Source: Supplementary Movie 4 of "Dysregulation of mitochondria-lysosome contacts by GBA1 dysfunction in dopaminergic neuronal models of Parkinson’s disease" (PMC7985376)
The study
The authors film mitochondria and lysosomes in living human midbrain dopaminergic neurons made from induced pluripotent stem cells, and study how the two organelles interact in healthy neurons and in neurons from Parkinson's disease patients with GBA1 mutations.

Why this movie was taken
It belongs to a set comparing neuronal compartments (soma, dendrite, axon); this one is from the soma of a wild-type, untreated neuron. Mitochondria are red (Mito-RFP) and lysosomes are green (Lyso-GFP). It is confocal time-lapse of a single small, highly magnified region on a black background, with no separate panels. The white outlined arrow is an annotation marking the site the authors followed. Frames were taken every 2 s; the printed clock runs from 00:00 to 00:20, read here as minutes:seconds, which fits 11 frames. The legend gives 3-5 min for the recordings in general, so this file appears to be a short excerpt. Scale bar 500 nm.

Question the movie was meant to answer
How do lysosomes and mitochondria behave relative to each other over time in the soma of a living human neuron?

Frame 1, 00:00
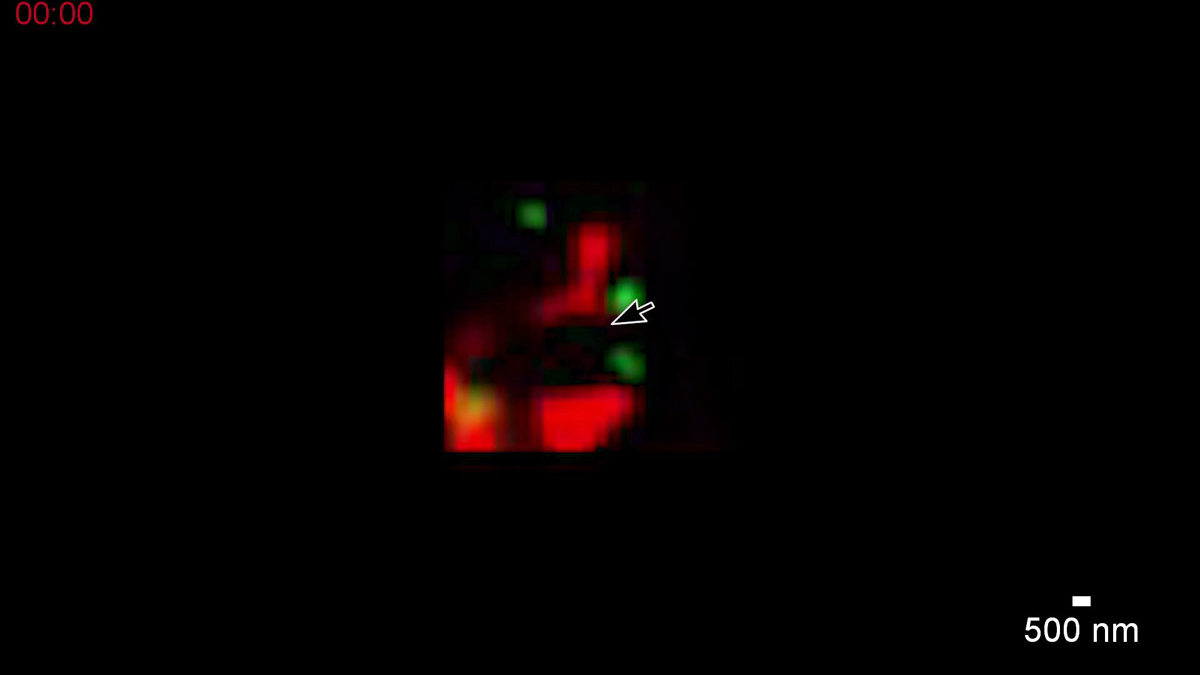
The soma of this dopaminergic neuron packs mitochondria, which supply ATP and buffer calcium, close to lysosomes, which degrade cargo and store calcium and lipids. In other cells the two organelles form contacts without fusing or any mitophagy: GTP-bound Rab7 on the lysosome promotes tethering, and TBC1D15, recruited to mitochondria by Fis1, drives Rab7 GTP hydrolysis so that they let go. Such contacts can mark mitochondrial fission sites and pass metabolites between the organelles. GBA1 encodes the lysosomal enzyme glucocerebrosidase, so this wild-type neuron provides the baseline for asking whether its loss alters contact dynamics. The test here is whether a lysosome stays beside its mitochondrion from frame to frame or drifts away.

At the start, one Lyso-GFP lysosome already lies against the flank of a bent Mito-RFP mitochondrion, near its lower end at the marked site. A second sits just above a larger mitochondrial mass, a third overlaps another mitochondrion, and a fourth lies free of any bright mitochondrion. Apposed and separate lysosomes thus coexist in this small patch. Membranes tethered about 10 nm apart are below confocal resolution, so apposition alone cannot prove contact, and overlap could be one organelle lying above another; persistence or shared movement would be stronger evidence.

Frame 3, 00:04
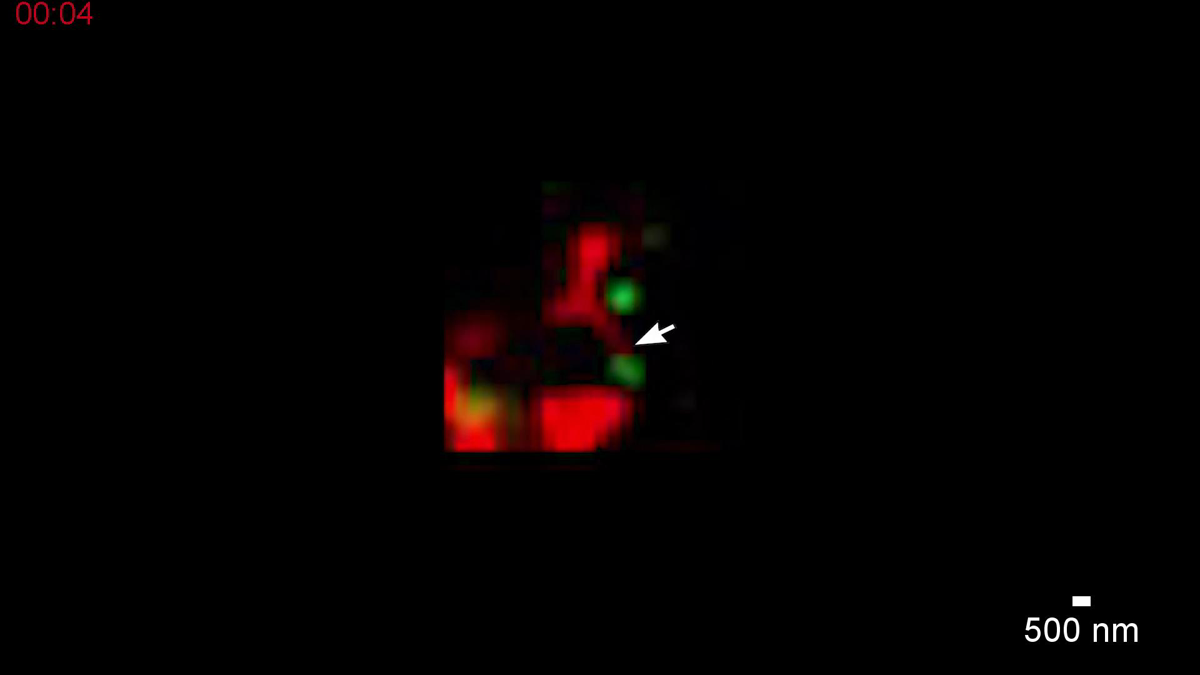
The mitochondrion now reaches a second lysosome, and it is the mitochondrion that closes the gap. Within 4 s its lower end has sent out a thin, dim Mito-RFP process about 1.2 µm long, passing below the first lysosome to end at the one above the large mitochondrial mass, which barely moves. The marked site is therefore better read as this meeting point than as the first lysosome's flank; the change from open to filled arrow probably denotes before and during contact.

Growth of at least 0.3 µm/s (the 00:02 picture repeats the opening one, so it may have been quicker) fits a motor pulling out a tubule: in other cells, kinesin-1 (KIF5B) draws thin tubules from mitochondria along microtubules [PMC7478960]. A tubule tilting into the focal plane would look similar. Whether tethers engage is unresolved.

The first lysosome keeps its place beside the mitochondrion, consistent with tethering or simple crowding. The free lysosome has left its position, by transport or by leaving focus.

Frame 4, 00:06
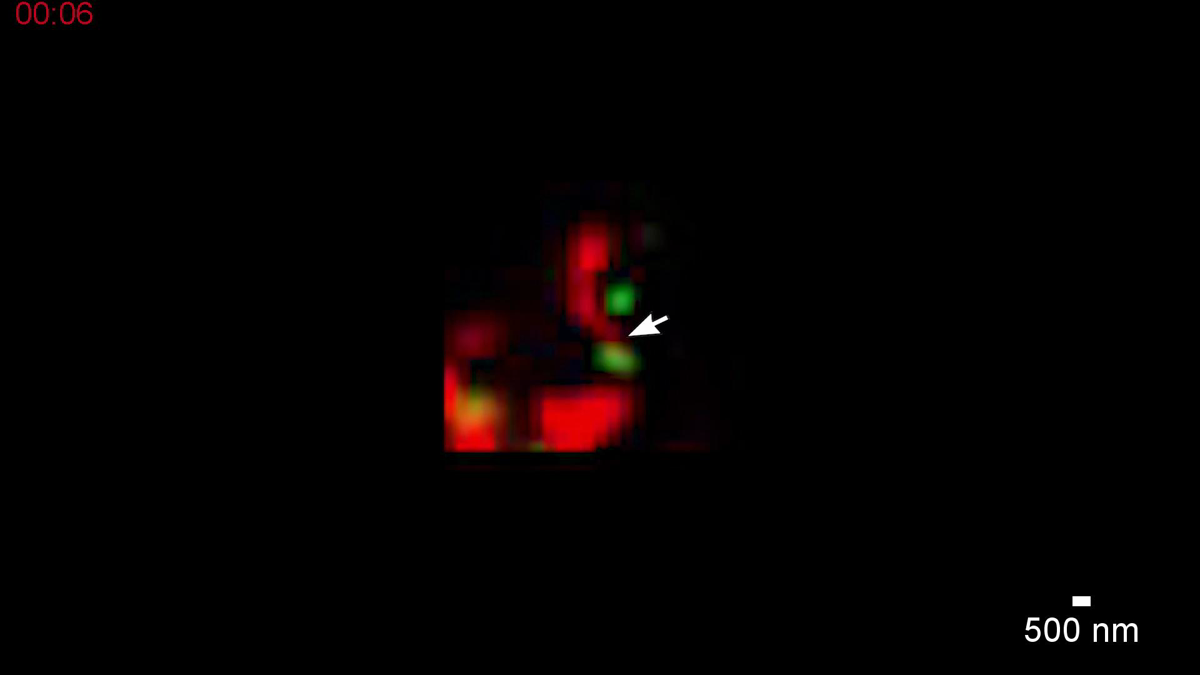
The second lysosome now moves onto the mitochondrial process: it travels about 0.45 µm in 2 s back along the line of the process toward the parent mitochondrion, widening its gap from the large mitochondrial mass. That mass and the first lysosome hardly shift, so drift of the whole patch cannot explain it. The end of the Mito-RFP signal does not draw back with it, so this step does not show a retracting tubule towing a tethered lysosome. Having been reached by the mitochondrion, the lysosome now does the moving.

Dynein or kinesin could carry the lysosome along the same microtubule that supports the process, or a sliding contact could let it ride along the mitochondrial surface; local cytoplasmic flow is also possible, and one step cannot separate these. Mito-RFP now covers much of the lysosome and the process is brighter along its length, consistent with closer apposition or with more of the process in focus. Overlap at this resolution does not show fusion or engulfment.

The first lysosome stays beside the mitochondrion, while the short side bulge at the mitochondrion's lower end has disappeared, so the mitochondrion is remodelling even as both lysosomes remain close.

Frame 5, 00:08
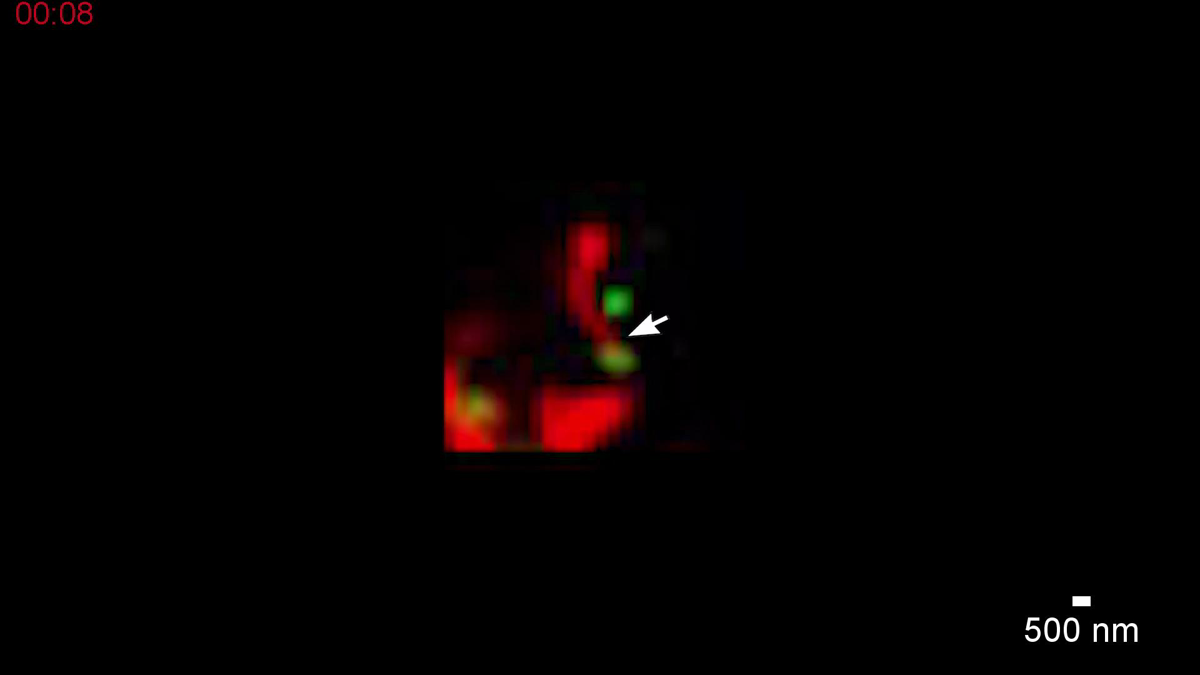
The mitochondrial process and the second lysosome have stopped moving but stay together, so their apposition has now lasted at least 4 s since 00:04. The lysosome keeps its place and its gap from the large mitochondrial mass, moving less than 0.05 µm. A pause in both at once fits a tethered pair whose pulling forces have balanced or ceased, but two organelles resting side by side would look the same, so this step shows persistence without evidence of shared movement.

The process now forms a more continuous Mito-RFP tail from its parent mitochondrion to the lysosome, brighter toward its end. Probably more of it lies in focus, or mitochondrial contents have moved into the tubule. No break appears, so there is no sign of fission at this contact so far. Mito-RFP now overlaps nearly the whole lysosome and the two signals mix more evenly, which at this resolution could be the tip lying over or under it. The first lysosome remains beside the mitochondrion.

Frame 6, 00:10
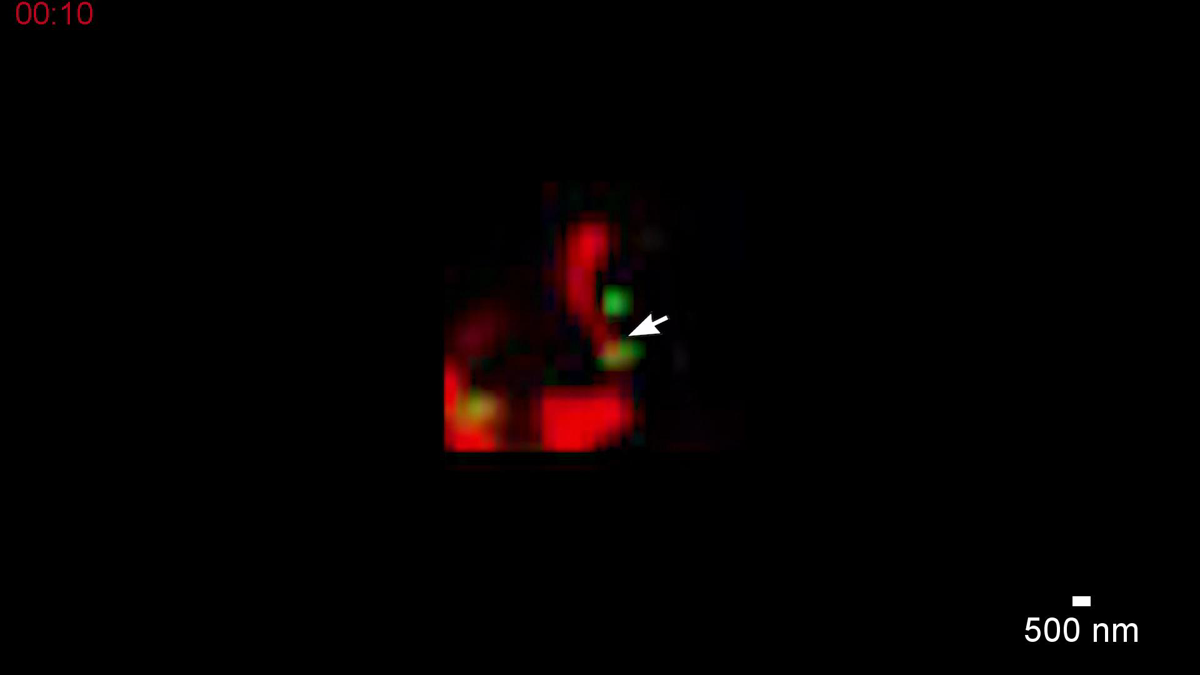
The process and the second lysosome remain joined, so their apposition has now lasted at least 6 s, but its geometry has shifted. The lysosome has become more elongated and tilted, and Mito-RFP overlap is now concentrated on the side where the process arrives, while the far side shows purer Lyso-GFP. Total overlap is hardly lower, so it has been redistributed, which fits distinct organelles meeting at one edge better than fusion or engulfment. The lysosome has probably rolled or slid around the tip, or the tip has tilted in focus; a tug on a tether could also draw it out.

The lysosome also sits perhaps 0.1-0.2 µm closer to the parent mitochondrion and a little farther from the large mitochondrial mass. The end of the process hardly moves, and the step is close to the resolution limit, so it could be constrained jiggling. A tether would allow such small movements without release.

The process stays continuous, again without sign of fission, and the first lysosome keeps its place beside the mitochondrion.

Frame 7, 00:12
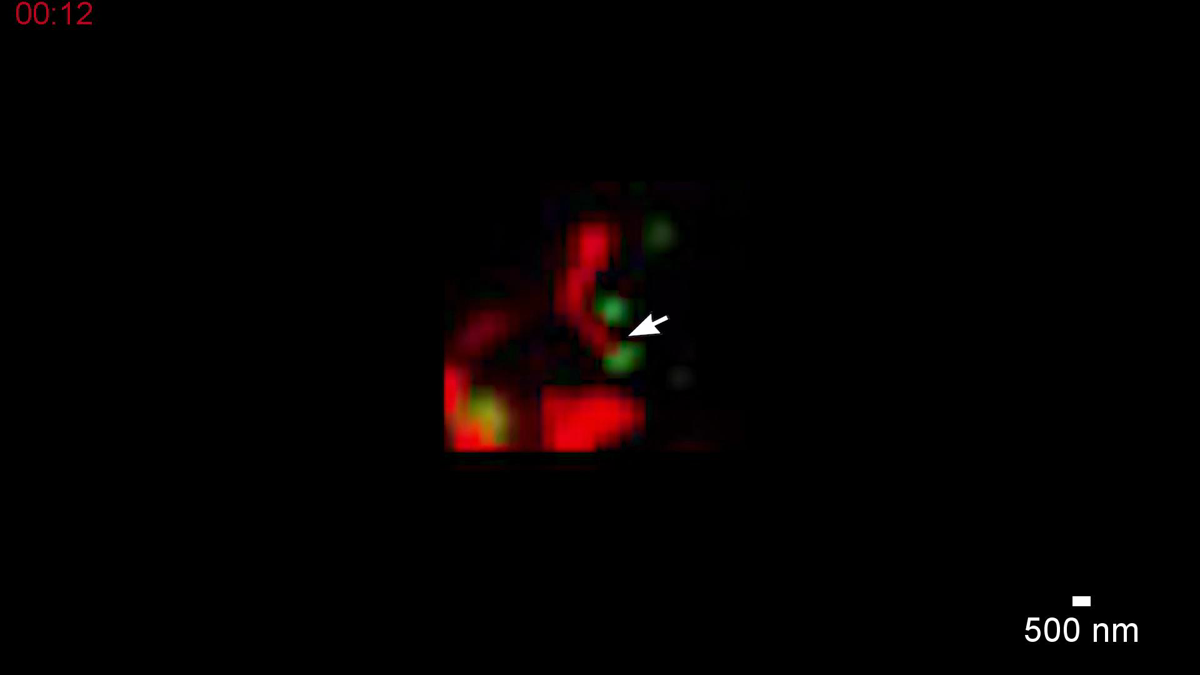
The process and the second lysosome begin to separate in outline, meeting more nearly edge to edge after at least 8 s of apposition. The end of the process draws back by about 0.3 µm while the lysosome shifts slightly the other way, so Mito-RFP overlap on it falls by about half and is confined to its near side, leaving a rounder body of purer Lyso-GFP. This weakens fusion or engulfment further: the earlier mixing was probably the tip lying over or under the lysosome. Losing overlap could also be a first step toward release, but no gap is resolved. In HeLa and other cells a pair is typically scored as a contact only after more than 10 s of close proximity [PMC9437119], so the next frames matter.

Both lysosomes shift about 0.1-0.2 µm toward the large mitochondrial mass, undoing the second one's small approach at 00:10 and favouring constrained jiggling. The process remains unbroken and is more distinct along its length.

A dim lysosome beside the mitochondrion's upper end brightens, probably by rising into focus, so apparent arrivals and losses here need not mean lateral transport.

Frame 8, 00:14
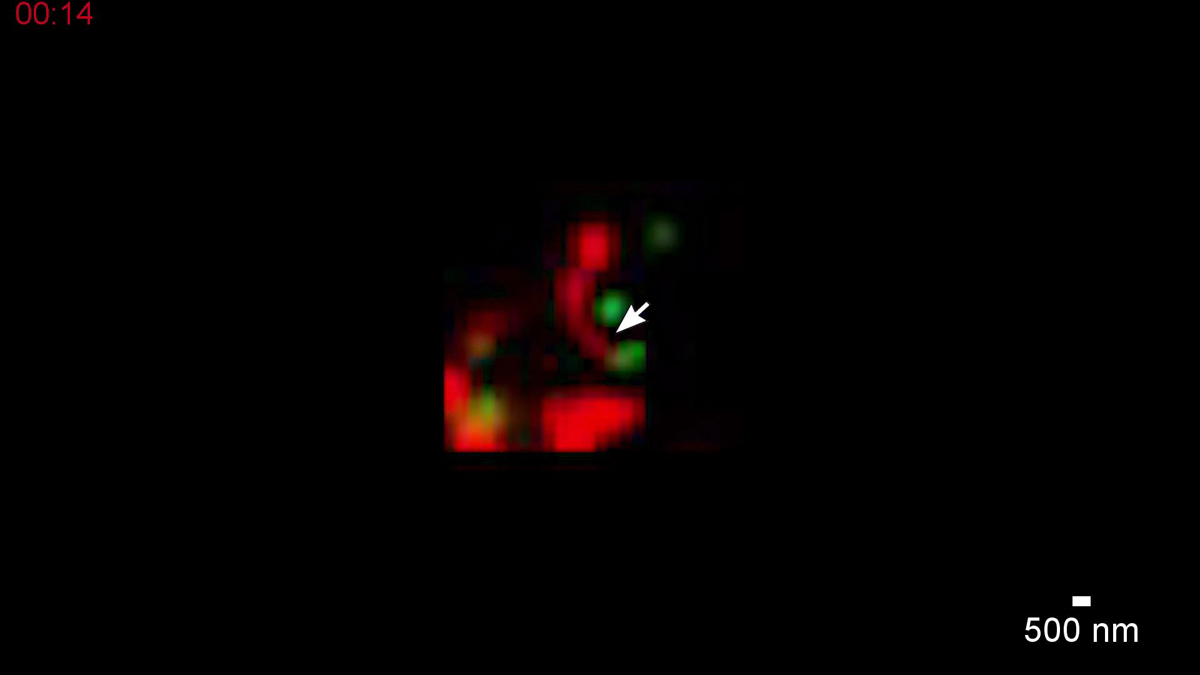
The second lysosome shifts outward while remaining against the mitochondrial tip, so their apposition has now lasted at least 10 s, roughly the duration used in other cells to call a contact stable [PMC9437119]. Its Lyso-GFP moves about 0.2 µm away from the parent mitochondrion, mostly sideways, and the end of the process reaches outward by a similar amount. Mito-RFP overlap is about what it was at 00:12, confined to the near end where the process arrives, so the loss seen then has neither continued much nor reversed. Tip and lysosome moving outward together would suit a tether, but the steps are near the resolution limit and a process regrowing beside a drifting lysosome would look the same. The lysosome is no more elongated than before, and a fixed image edge cuts off its far side, so nothing shows it being stretched.

The process curves more smoothly around the first lysosome, which stays beside it after 14 s. The mitochondrion remains continuous from its bright upper end to its tip, with no sign of fission. Lyso-GFP also appears over the dim mitochondrion beyond the third lysosome, by arrival or by entering focus.

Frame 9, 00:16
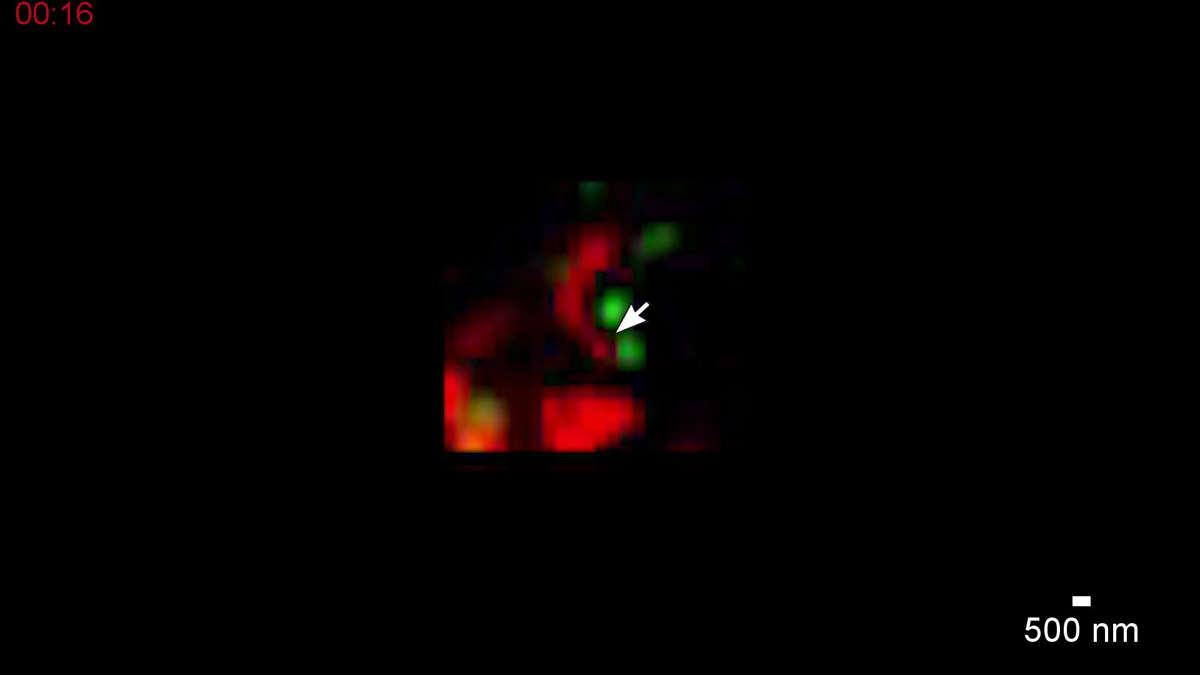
The second lysosome stays next to the mitochondrial tip about 12 s after they met, but their outlines are now almost fully separate. Its Lyso-GFP shifts about 0.2 µm toward the first lysosome, and its near end hardly mixes with Mito-RFP any more. A narrow strip dimmer than either organelle now lies between them; it still carries weak Mito-RFP and is too close to the resolution limit to call release. Overlap has fallen progressively since its peak at 00:08 while the pair stayed close, which fits the tip gradually sliding off the lysosome, with a flexible tether or confinement keeping them near each other.

The mitochondrial tip shows as a small Mito-RFP bead on a dimmer neck, either local swelling or uneven focus; the neck keeps about two thirds of the bead's signal, and one frame cannot show constriction. The parent mitochondrion is fairly even below its upper end.

Dim lysosomes appear around that upper end while the Lyso-GFP beyond the third lysosome disappears, probably largely through focus. The first lysosome has not moved.

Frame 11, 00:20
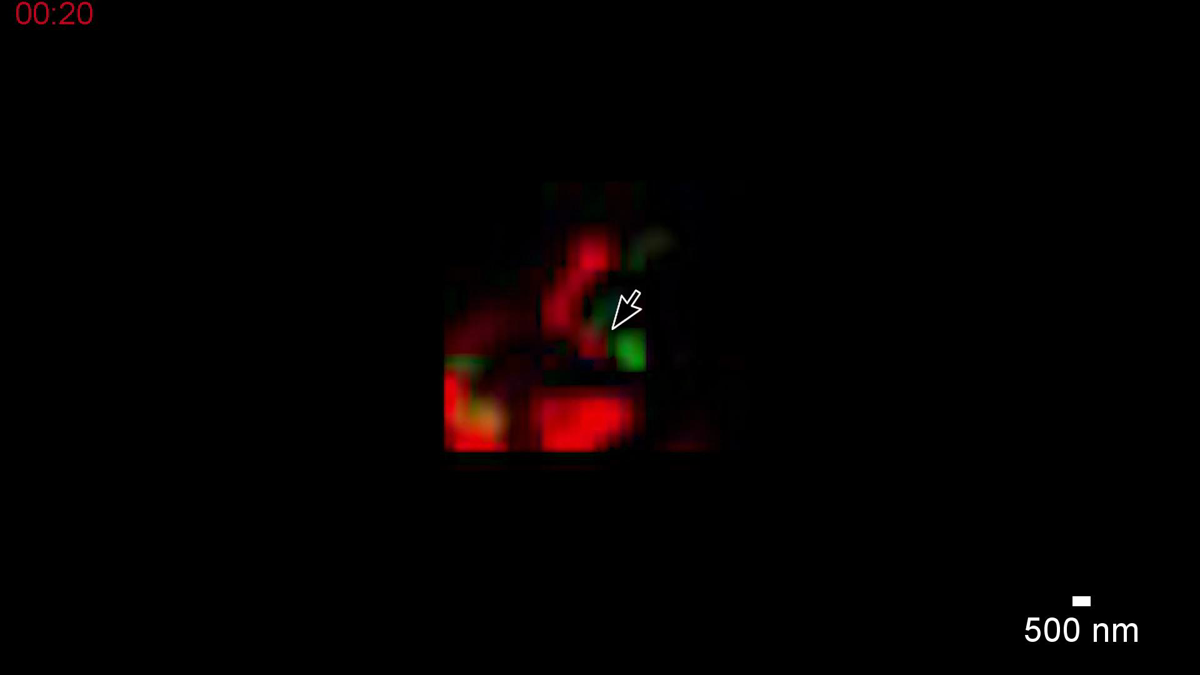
The mitochondrion and the second lysosome have probably let go of each other. The Mito-RFP end has drawn back by about 0.5 µm: the bead at its tip has shifted about 0.2 µm and the dim signal that bridged to the lysosome is gone, while the lysosome moves only about 0.1 µm. So the mitochondrion withdraws, just as it had closed the gap at the start. A dark gap of about 0.3 µm now separates them, so the strip at 00:16 may have been its beginning. The gap is near the resolution limit, but the arrow's return to its open form suggests the authors also scored release. The 00:18 picture repeats 00:16, so apposition lasted about 12 to under 20 s by the clock.

The lysosome stays intact, which fits transient contact rather than mitophagy or fusion. The dim neck behind the mitochondrial tip persists without a clear break, so fission is not seen but pinching of the tip cannot be excluded. Rab7 GTP hydrolysis by TBC1D15 could have loosened the tether, though tubule tension alone might suffice; neither is visible here.

The first lysosome, so steady until 00:16, fades to a dim remnant beside the mitochondrion, as does the one near the upper end. The second stays bright, so general bleaching is unlikely; both probably left focus.

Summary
In the neuronal soma, mitochondria and lysosomes crowd together and can stay apposed briefly without merging. In other cells, GTP-bound Rab7 promotes tethering and TBC1D15-driven GTP hydrolysis promotes release [PMC11772484]; neither is visible here. At 00:00 one lysosome lay beside the mitochondrion, while a second sat about 1 µm from its lower end. By 00:04 the mitochondrion had extended a thin process to that second lysosome. At 00:06 the lysosome moved about 0.45 µm back along the process, whose end stayed in place, so their overlap increased. Overlap peaked at 00:08, halved by 00:12 as the process end drew back, and was nearly gone by 00:16, while the two stayed close. By 00:20 a dark gap of about 0.3 µm separated them and the mitochondrial end had withdrawn, so the mitochondrion had probably let go after about 12 to under 20 s. The lysosome remained intact, so nothing indicates fusion or engulfment. No break appeared in the mitochondrion, though a dim neck behind its tip at 00:16 and 00:20 leaves later fission open.

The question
The movie answers this partly. One mitochondrion and one lysosome met, stayed together and probably parted: apart at 00:00, apposed from 00:04 to about 00:16, separate at 00:20. This fits a transient contact, with the mitochondrion making both the approach and the withdrawal and the lysosome moving along it in between. It lasted about as long as the 10 s minimum used to score contacts in other cells [PMC9437119]. Persistence is the best evidence for a tether; clear shared movement was not seen, only a small outward step of both at 00:14 near the resolution limit. The final gap is also near that limit, and the 10 nm tether distance is unresolved. The open and filled arrows agree with this reading but are the authors' own scoring. The pictures at 00:02 and 00:18 repeat the ones before them, so meeting and parting are each known only to within about 4 s. One event in 20 s cannot give a typical duration or frequency, or compare compartments or GBA1 genotypes.

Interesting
First, the mitochondrion did the reaching, at 0.3 µm/s or faster (00:00 to 00:04). Motor-drawn tubules may search for lysosomes. I am moderately sure of the extension, since focus could mimic it, and unsure of the cause. Fast volumetric imaging with microtubule labelling and KIF5B depletion would test this.

Second, the first lysosome was not fixed: small steps add up to a creep of roughly 0.5 µm along and toward the mitochondrion by 00:14, as the mitochondrion curved around it. With the second lysosome's slide along the process at 00:06, this suggests contacts may slide. Simple confinement or transport on a shared microtubule could do the same. The movements are fairly clear, tethering uncertain. Tracking relative motion with a split-fluorophore contact sensor, with and without Rab7 inhibition, would help.

Third, separation coincided with withdrawal of the mitochondrial tip, so tubule tension may help break contacts. Confidence is low, because the first lysosome faded by 00:20 and focus or a mix-up between lysosomes could mislead. Faster volumetric imaging with laser cutting of the tubule, alongside TBC1D15 loss, could separate tension from Rab7 hydrolysis.

